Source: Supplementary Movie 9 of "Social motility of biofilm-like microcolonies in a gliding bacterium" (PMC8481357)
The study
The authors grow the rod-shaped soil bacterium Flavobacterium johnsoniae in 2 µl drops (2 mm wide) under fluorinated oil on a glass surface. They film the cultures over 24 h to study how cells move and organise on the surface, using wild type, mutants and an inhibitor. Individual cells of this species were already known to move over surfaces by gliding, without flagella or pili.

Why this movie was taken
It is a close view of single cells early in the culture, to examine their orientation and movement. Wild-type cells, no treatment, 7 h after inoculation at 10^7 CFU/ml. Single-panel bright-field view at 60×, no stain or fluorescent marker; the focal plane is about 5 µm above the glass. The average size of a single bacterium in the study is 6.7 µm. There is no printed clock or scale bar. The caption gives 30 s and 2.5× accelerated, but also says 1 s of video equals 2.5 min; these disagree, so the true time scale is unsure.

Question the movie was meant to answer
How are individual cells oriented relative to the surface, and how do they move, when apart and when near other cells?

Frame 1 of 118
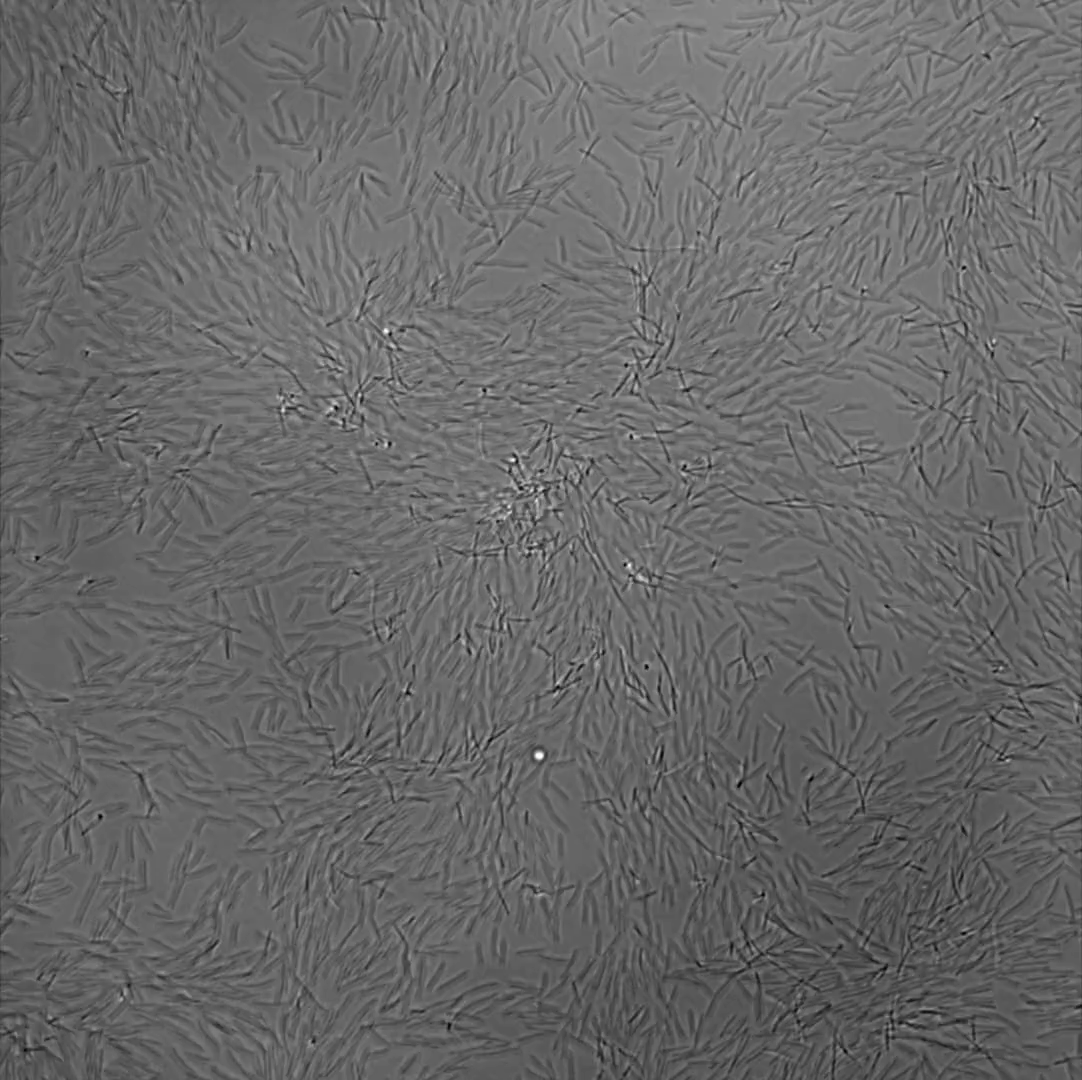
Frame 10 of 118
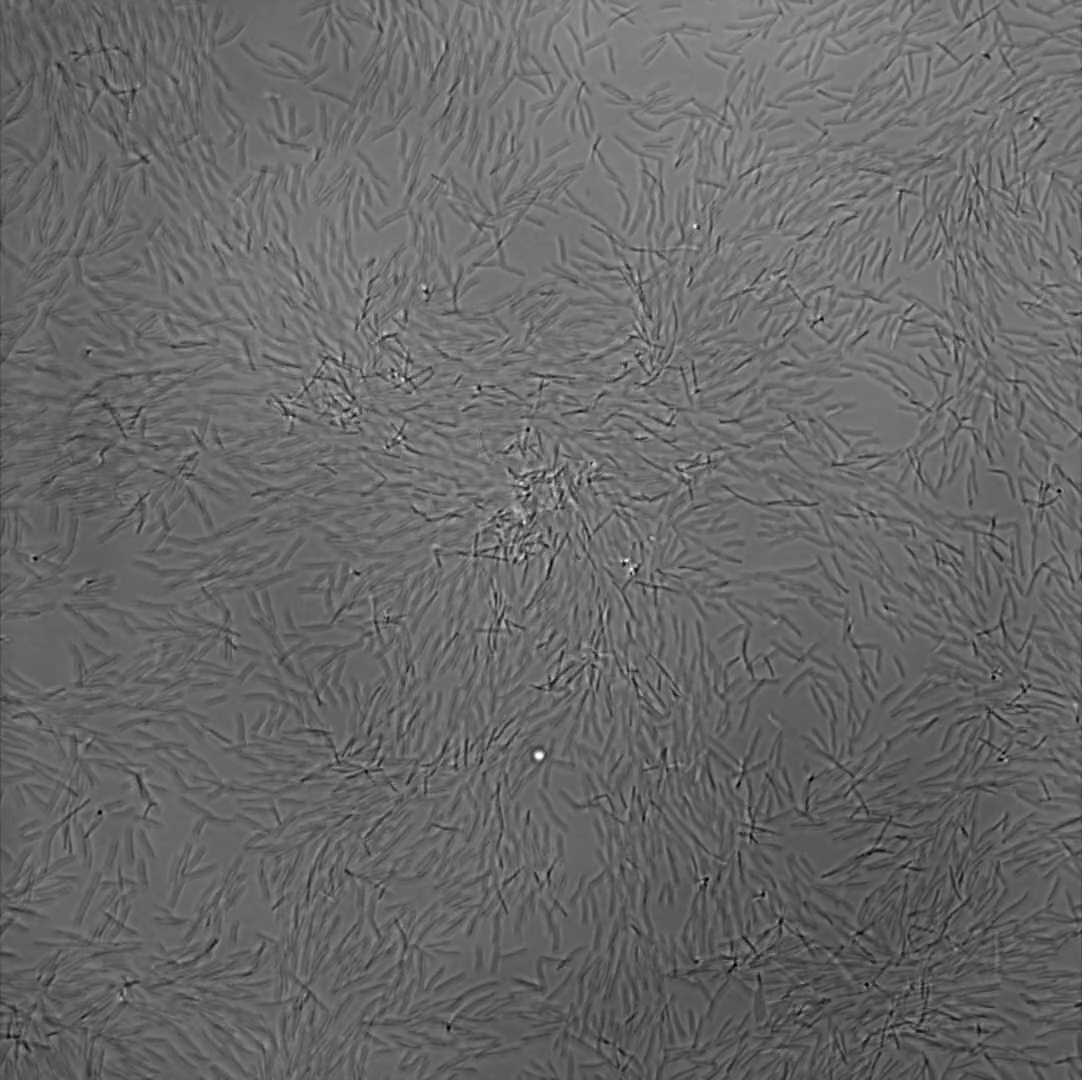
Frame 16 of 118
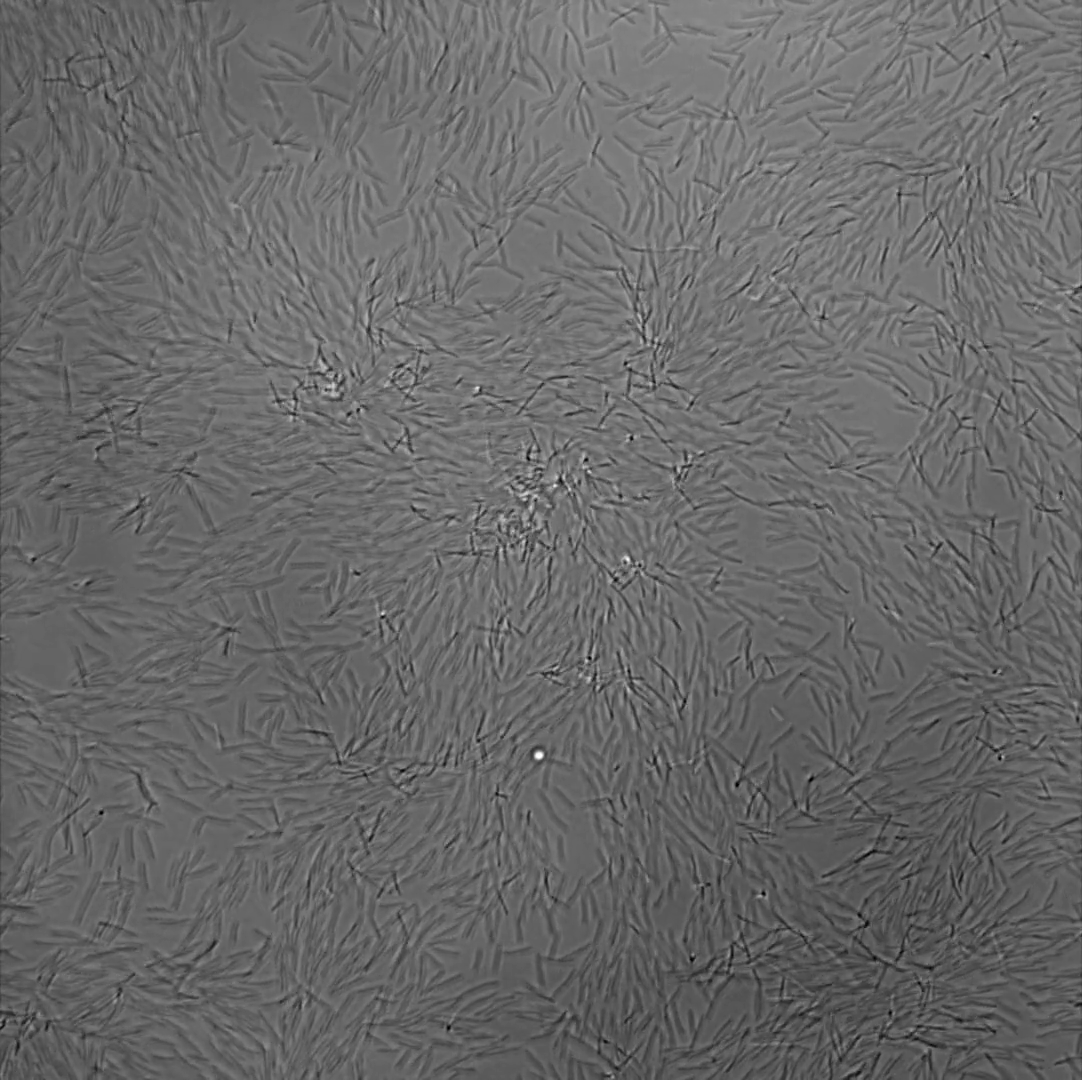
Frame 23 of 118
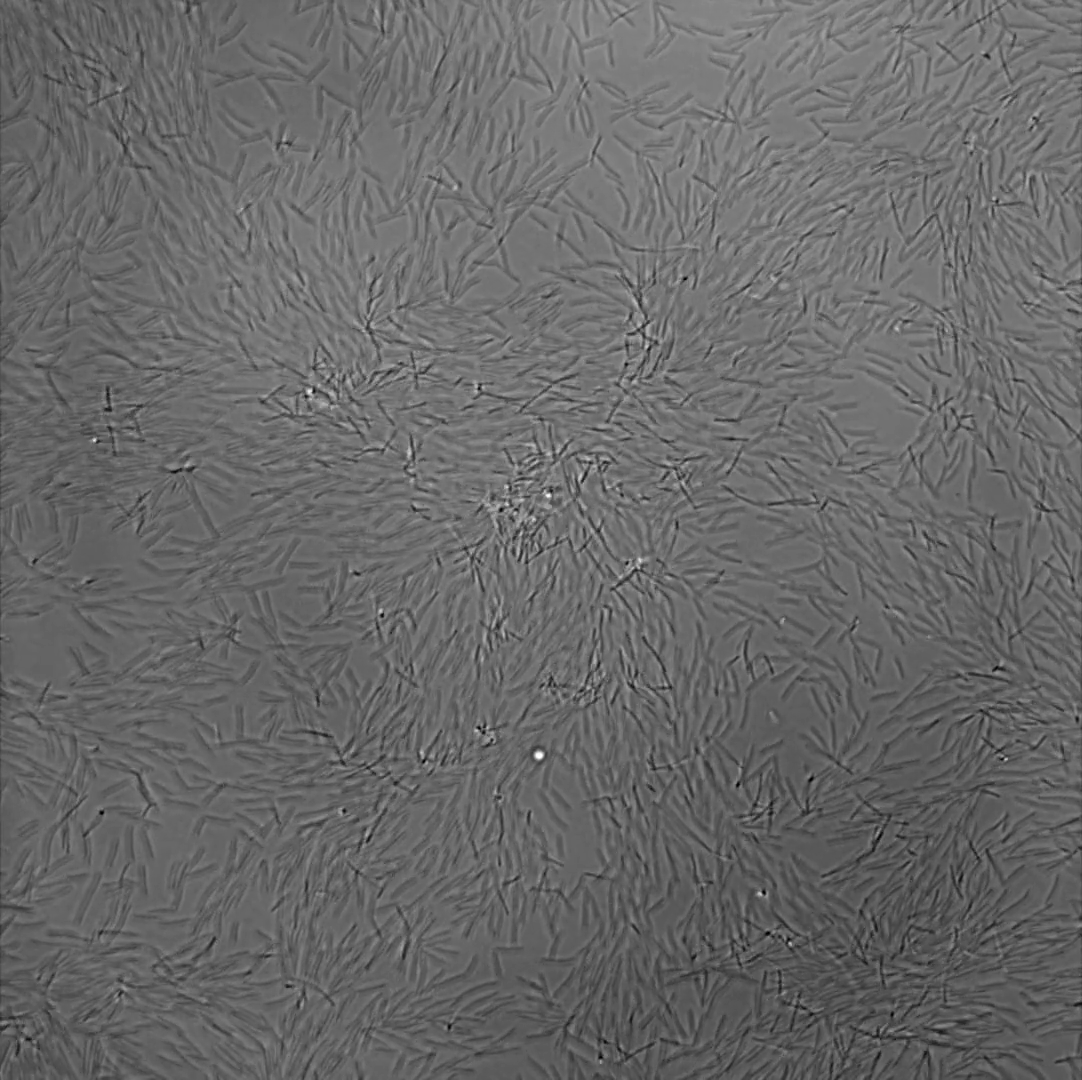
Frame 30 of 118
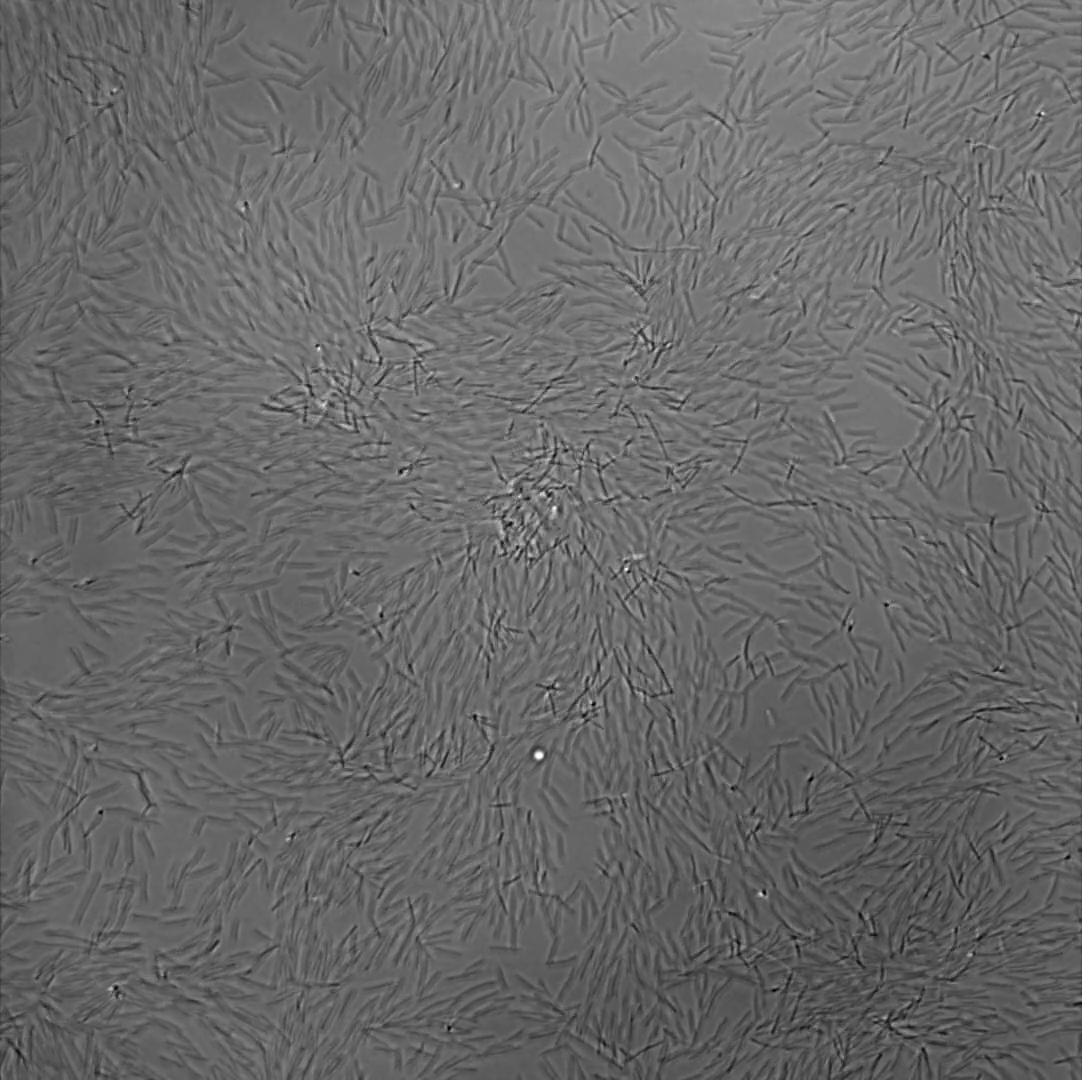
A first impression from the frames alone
Lifted cells are active while the flat, nominally gliding layer is almost stalled. Frames: flat rods shift by less than about a tenth of a body length in ten frames and keep their stream headings, while raised rods nearby change from spot to rod or change heading within one to a few frames. Known: single wild-type cells can glide on glass at about 2 µm/s. Inference: even on the faster caption scale (30 s over 118 frames, about 0.25 s per frame), most flat cells stay below roughly 0.3 µm/s, and far below that on the slower scale. This reverses the simple expectation that surface contact means gliding. Flat cells may be held by many adhesins pulling against each other, or be jammed, while a cell held at one pole is free to swing.

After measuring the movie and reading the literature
Most tracked flat gliding bacteria barely move
In one film of a crowded 7-hour culture, about 257 of 395 tracked flat-looking gliding bacteria moved less than a tenth of a body length in ten frames, a minority glided slowly, and fast rearrangement was concentrated in a few tangles.

Flavobacterium johnsoniae glides by dragging adhesins along its surface, at about 1.7 µm/s on glass in dilute preparations. A reader of Movie 9 noted that flat cells look almost stalled while raised cells are lively. The controls that could explain this (a clock, motor-dead or CCCP-treated cells at 60x, an adhesin mutant, low-density wild type) are not among the listed films, so the cause is untested.

The second half of the claim came out narrower than stated. Dark, presumably raised, rods that could be followed moved no farther than flat ones (median 1.36 against 1.5 px along the axis in 10 frames) and turned little more. Away from tangles the two were alike. Rapid change is concentrated in a few tangles, where about 19 of 26 dark rods were lost within 10 frames; the few faint rods there changed fast too, so location may matter more than height. Because tangles were picked by their low correlation, part of this contrast is built in. Standing cells are missed by the rod filter, so raised activity may be underestimated.

The first half largely holds for this one field. Of 420 flat-looking rod sightings about 395 were tracked for 10 frames, and about 257 of those moved less than 3 px, roughly a tenth of a body length. The tracker recovered synthetic rods moving up to 5 px per frame. Drift is under half a pixel, and compression hides about 1 px per 20 frames. Yet about 53 of 395 moved more than 6 px, one slow glider is plain by eye, and some tracks contain single large steps that may be real or tracker jumps. At an inferred 0.25 s per frame the median is 0.1-0.2 µm/s.

Why slow? Crowding had no effect over 10 frames but a weak one over 20. Attachment by adhesins is plausible, since motors can run on cells that do not travel, but jamming, low energy and a wrong clock remain. In Movie 10, a sparser, older culture of a hyper-motile mutant, only 32% of tracked rods moved less than 3 px.

The source paper reports flat orientation and pinwheeling on contact. I found no flat-cell speed in what I read, with Fig. 3 and parts of the supplements unopened. Its force model uses the literature maximum of 2 µm/s. What remains new is a descriptive distribution from one field, of modest interest.

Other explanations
1. JAMMING, about 25%. For: weak negative crowding effect over 20 frames; sparser Movie 10 is faster; 90th-percentile shift falls from 7.9 px in the least crowded third to 6.3 px in the most crowded. Against: medians equal across the thirds (2.0, 2.1, 2.1 px) and no rank correlation over 10 frames; cells beside gaps still. Density range narrow; Movie 10 is another strain and age.

2. LOW ENERGY OR CULTURE CONDITION under oil, about 20%. For: flat 95th percentile stays well below 2 µm/s. Against: tangles in the same field rearrange fast, if that is motor driven; Movie 10's 95th percentile reaches about 1.3 µm/s. No oxygen, medium or temperature test.

3. CLOCK OR SCALE ERROR, about 10% as full explanation. For: the caption contradicts itself; no clock. Against: 30 s over 118 frames is 0.25 s/frame, and the authors' 'about 2 Hz' in Movie 10 could not be seen at many seconds per frame. Affects speeds, not the pixel counts.

4. UNDER-SAMPLED BACK-AND-FORTH MOTION, about 5%. Against: one-frame flat shifts were all below 3 px to rounding. For: occasional larger single steps and reversals over seconds.

5. CODEC FREEZING, under 5% as full explanation: about 1 px per 20 frames.

6. BROWNIAN SWINGING as the source of tangle motion, about 25%; not excluded, no motor-dead film at this scale.

7. HEIGHT OR CONTRAST BIAS. Dark is only a proxy for raised, includes crossings, and the rod filter misses standing cells (visible as spots), so raised activity may be underestimated. This could partly rescue the first reader's contrast.

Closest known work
Nearest opened: PMC9870892 (passages). Same species; SprB keeps moving on cells that do not travel on glass. Differs: cephalexin-elongated cells, no crowd, no moving fraction.
PMC8986121 (passages): wild-type cells average 1.7 µm/s on glass, stopped by CCCP. Differs: dilute, washed, adherent gliding cells, so non-travelling cells may not be scored.
PMC8481357 (source; opened in part): same film, flat and pinwheeling cells described, no flat-cell speed found.
PMC7918930 (passages): wild type moves in clusters at agar colony edges; sprB mutant cells static.
Seen in search only, not opened: PMC10936215, PMC8444969, PMC7807042, PMC5879114, PMC11773418.
LEFT AS NEW: a moving fraction and displacement distribution for flat-looking wild-type cells in one crowded under-oil field. That cells of this species can sit on glass without travelling is not new.

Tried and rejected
Fixed-window correlation as a speed measure: median 0.43 at 10 frames, but a thin rod loses correlation with 1-2 px of sideways motion; rods were tracked instead. A first large tracking run returned nothing and was rerun in batches. 'Dark = raised = active' as a general rule: rejected. Codec freezing as full explanation: rejected. The 20-frame and crowding tests for Movie 10 did not finish. Pinwheel rotation rate was not measured; about 4 frames/s is too slow for 2 Hz. My earlier wording 'well under a tenth of textbook speed' was too strong and is withdrawn: the <3 px class means below about 0.25-0.3 µm/s.

